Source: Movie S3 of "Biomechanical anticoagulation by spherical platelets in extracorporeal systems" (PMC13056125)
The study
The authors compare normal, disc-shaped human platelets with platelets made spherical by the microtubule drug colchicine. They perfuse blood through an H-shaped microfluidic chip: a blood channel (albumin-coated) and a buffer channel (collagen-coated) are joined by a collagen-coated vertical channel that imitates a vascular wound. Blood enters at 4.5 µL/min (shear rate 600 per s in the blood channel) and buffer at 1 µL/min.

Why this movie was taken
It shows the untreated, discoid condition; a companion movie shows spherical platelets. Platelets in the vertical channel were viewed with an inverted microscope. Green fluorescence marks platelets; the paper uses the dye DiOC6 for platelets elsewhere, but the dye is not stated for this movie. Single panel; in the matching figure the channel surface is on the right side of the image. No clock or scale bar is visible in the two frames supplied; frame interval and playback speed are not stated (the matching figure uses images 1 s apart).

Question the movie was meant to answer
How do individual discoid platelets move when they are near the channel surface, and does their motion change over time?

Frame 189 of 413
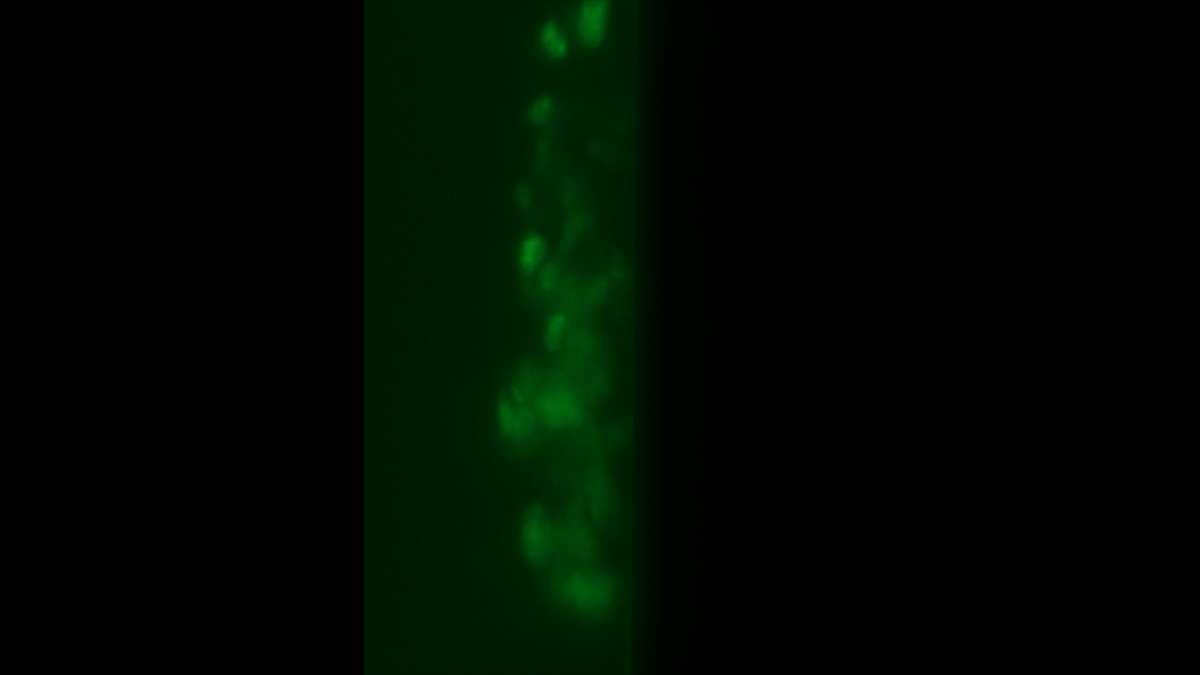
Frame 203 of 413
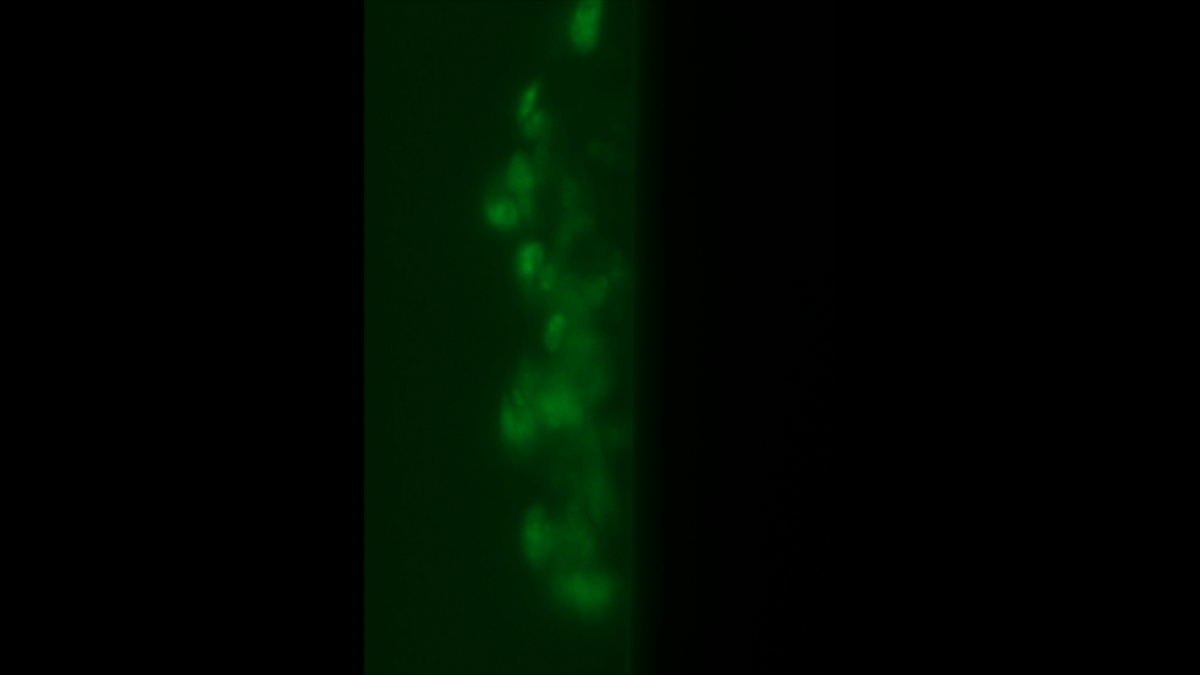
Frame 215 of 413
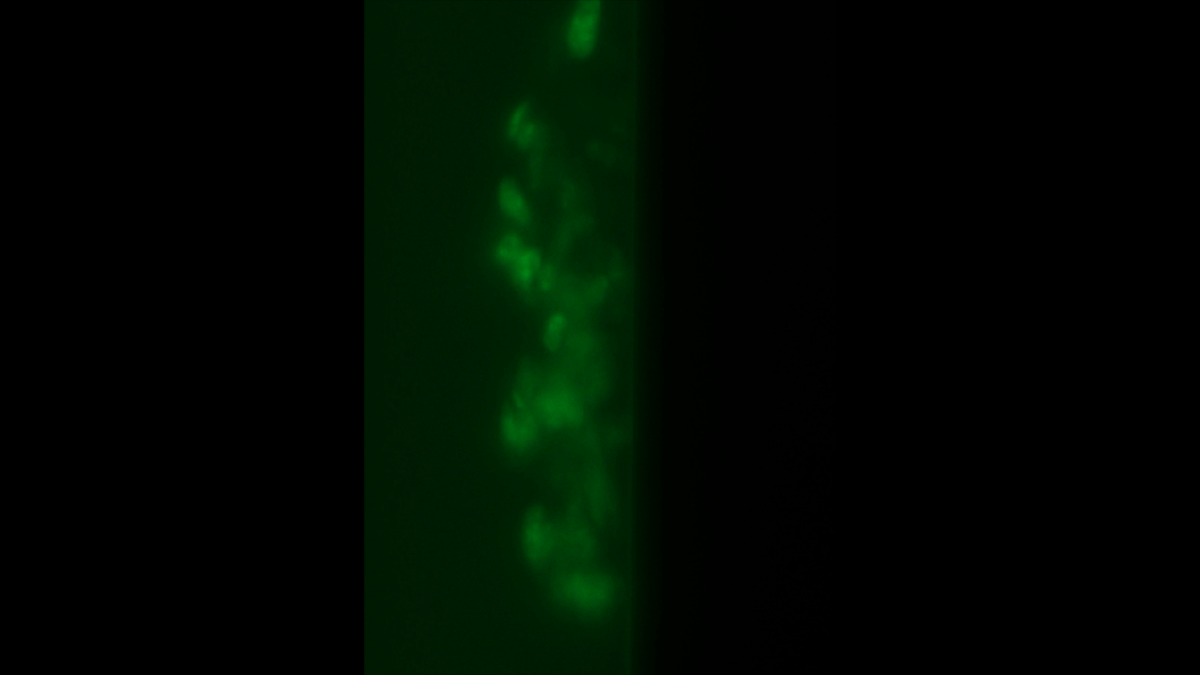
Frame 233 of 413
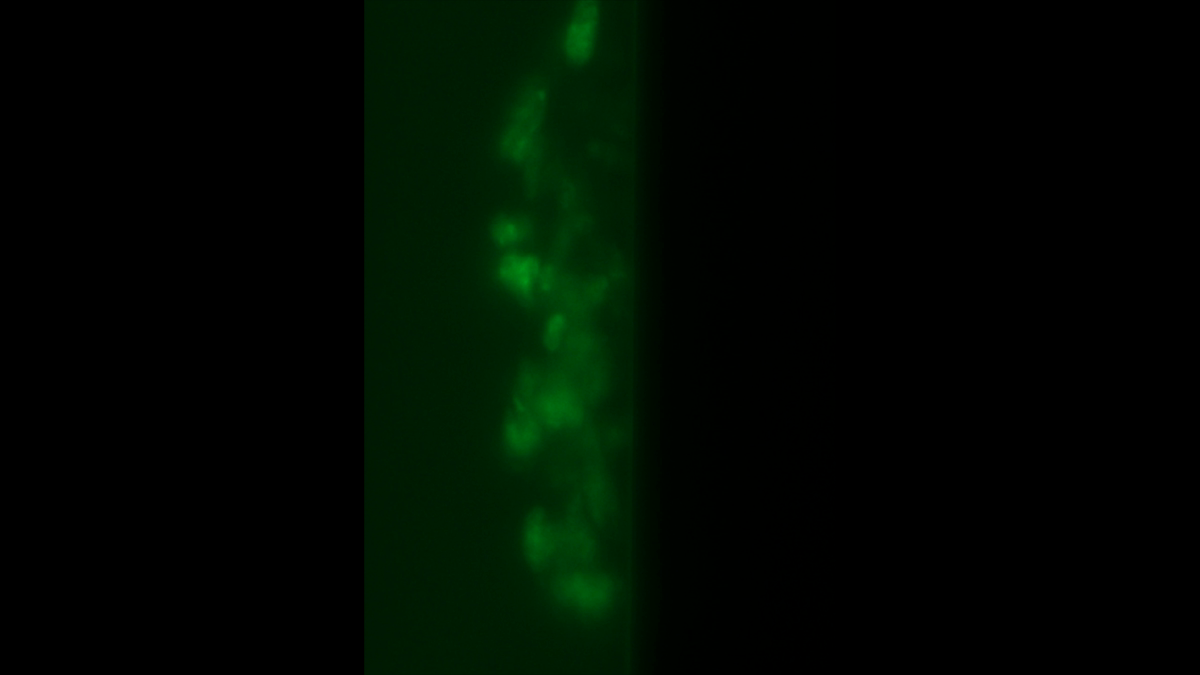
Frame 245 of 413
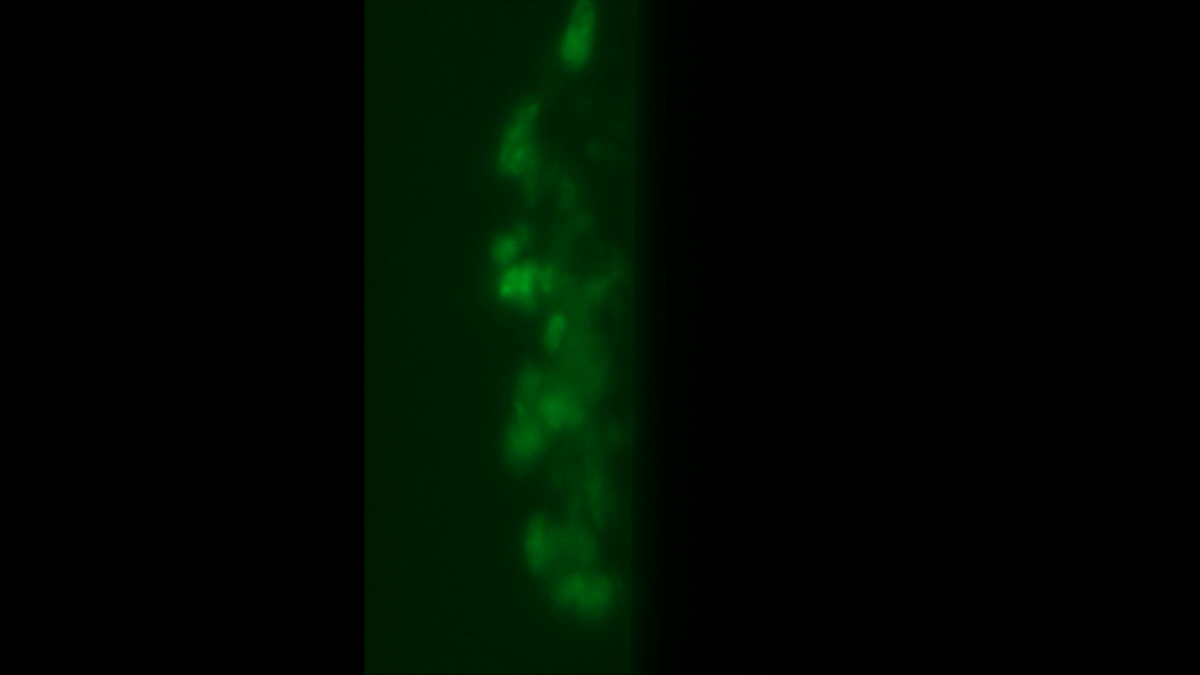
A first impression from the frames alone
A nearly stationary platelet starts to move soon after a newcomer lands against it. Seen: the elongated platelet barely moves for about 180 frames. A newcomer appears alongside it at 182 and leaves downstream by 202. The elongated platelet then advances several times faster for the rest of the movie and drifts lumenward. Inference: contact, pulling by the newcomer or a change in local flow may have broken some of its bonds, so arrivals could mobilise residents as well as add cells. A single coincidence cannot show cause.

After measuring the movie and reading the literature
Creeping platelet speeds up after neighbours pass it
One platelet that was already creeping along a clot moved about 2.6 times faster, on the movie's uneven clock, shortly after other platelets passed it, but it had begun to lean away from the wall before the first one arrived, so this single event cannot show that contact set it loose.

What could not be tested comes first: the movie has no clock, no flow tracers and no second discoid close-up, so the cause of this one event cannot be settled.

The first reader saw a nearly still platelet at the upstream end of a clot begin moving after a newcomer landed beside it. One resident of one examined did speed up, from 0.145 to 0.378 px/frame on the displayed time base. After frame 203 its visible body moves rigidly, so this is travel and not stretching. Three corrections follow.

First, it was never still: its tip was creeping from the first frame, with the rest of the body out of view. Second, the order is not simple. It began drifting off the wall around frames 139-147, some 40 frames before the newcomer appeared. While the newcomer was beside it, the wall-facing edge moved about 1.6 px back toward the wall and downstream progress paused. Afterwards the edge swung lumenward. Speed left its earlier trend only at 203, when the newcomer was already at the next platelet and other cells were arriving. A physical nudge is plausible; release by that nudge is inference. Arrivals are frequent enough that such a coincidence would occur about one time in four.

Third, the clock is uneven. About 91 distinct images fill 354 frames, and the resident's steps coincide with those of both loose platelets tracked downstream, which it does not touch. Even a distant, held cell moved faster for a while in 181-199 and 219-251, though its track is noisy. Uneven time or flow pulses therefore contribute. They account less well for the lasting change: over the whole later period that distant cell was not faster, and the bright slider slowed after 255 while the resident kept its pace.

Contact did not generally mobilise residents. Of six judged touched, one clearly sped up, one was mixed, three did not slide and one could not be tracked. One loose neighbour sped up before this newcomer reached it. These comparison cells may be anchored differently.

The simplest account is a weakly held platelet already peeling from the wall into faster flow, in a stream disturbed by arrivals. Measurements on other cells show that shear above a held cell can rise by nearly half as a neighbour passes, so any contact effect would be a new case of known physics. The source paper says discoid platelets decelerate and adhere and plots one platelet; the passages and panels examined do not discuss this accelerating one.

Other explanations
1. Newcomer contact freed the resident (about 15%). For: near-contact, a wallward push of about 1.6 px, release, then faster motion. Against: earlier drift, the delay, other arrivals. Count of residents judged by eye to be touched by another cell: 6 (5 in S3, 1 in S4). Clearly faster afterwards 1 (this one); mixed 1 (brightA: 0.33, then 0.51-0.64, then 0.17-0.19); no sliding 3 (static285 at most 0.036, mass340 at most 0.085 px/frame, and the S4 resident); untrackable 1 (smallB after 203). mass340's tiny speed did rise (0.014 to 0.03, briefly 0.085), so this count is not perfectly clean.

2. Uneven elapsed time or a flow surge (about 30%). For: synchronous steps; brightA 0.33 to 0.51-0.64; the distant lowerleft cell 0.063 (150-180) to 0.191 (181-199) and 0.211 (219-251), although that last window includes tracker swings of up to 4.5 px. Against: over the whole later period lowerleft is not faster (0.085 before, 0.062 after), and brightA slows after 255 while the resident keeps 0.30-0.36. So it can explain the jump at 199-255 better than the lasting change.

3. Elongation or tracking error (under 5%): excluded for 203-354, untestable earlier because the rear is out of view.

4. An off-field event upstream (the rest): the rear is outside the frame until about 270, so it cannot be tested.

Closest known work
Nearest opened: PMC3281875 (passages), flow mapping around an adherent leukocyte as a tumour cell approaches, collides, adheres and detaches; shear above the leukocyte 58.9, 60.9, 78.3, 73.8 and 86.6 per s. Same: a passing neighbour changes shear on a held cell. Differs: other cells; no resident speed-up reported in the passages read.

PMC12960359 (passages): simulation and microfluidics on collagen and VWF, force-dependent detachment, adhered platelets altering velocity and shear, continuous translocation on VWF. Differs: no contact-triggered onset in the passages read.

PMC12687593 (abstract only): platelet-VWF aggregates lifted off the wall; simulation.

PMC13056125 (source, opened in part): discoid sliding.

Nine searches of open titles and abstracts found no paper on an arriving platelet mobilising a resident. What is left as new is one uncontrolled event in which a resident is nudged wallward, then moves faster; that is an anecdote, not a demonstrated effect.

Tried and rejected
Could not be run: true frame times (no clock in S3), flow velocity (no tracers), repeat in a second discoid close-up (none supplied), body motion before about 270 (rear out of view). Stage drift: a wall patch stays within about 1 px vertically. Repeated frames: only new images used. Newcomer light biasing the centroid: checked with the wall-facing edge. Brightness or focus: 80-94 throughout. Elongation: rejected for 203-354. smallB as a clock: usable only before about 200. Level-45 and level-75 edges fail after about 303 and were not used. Conversion to µm/s was not made.

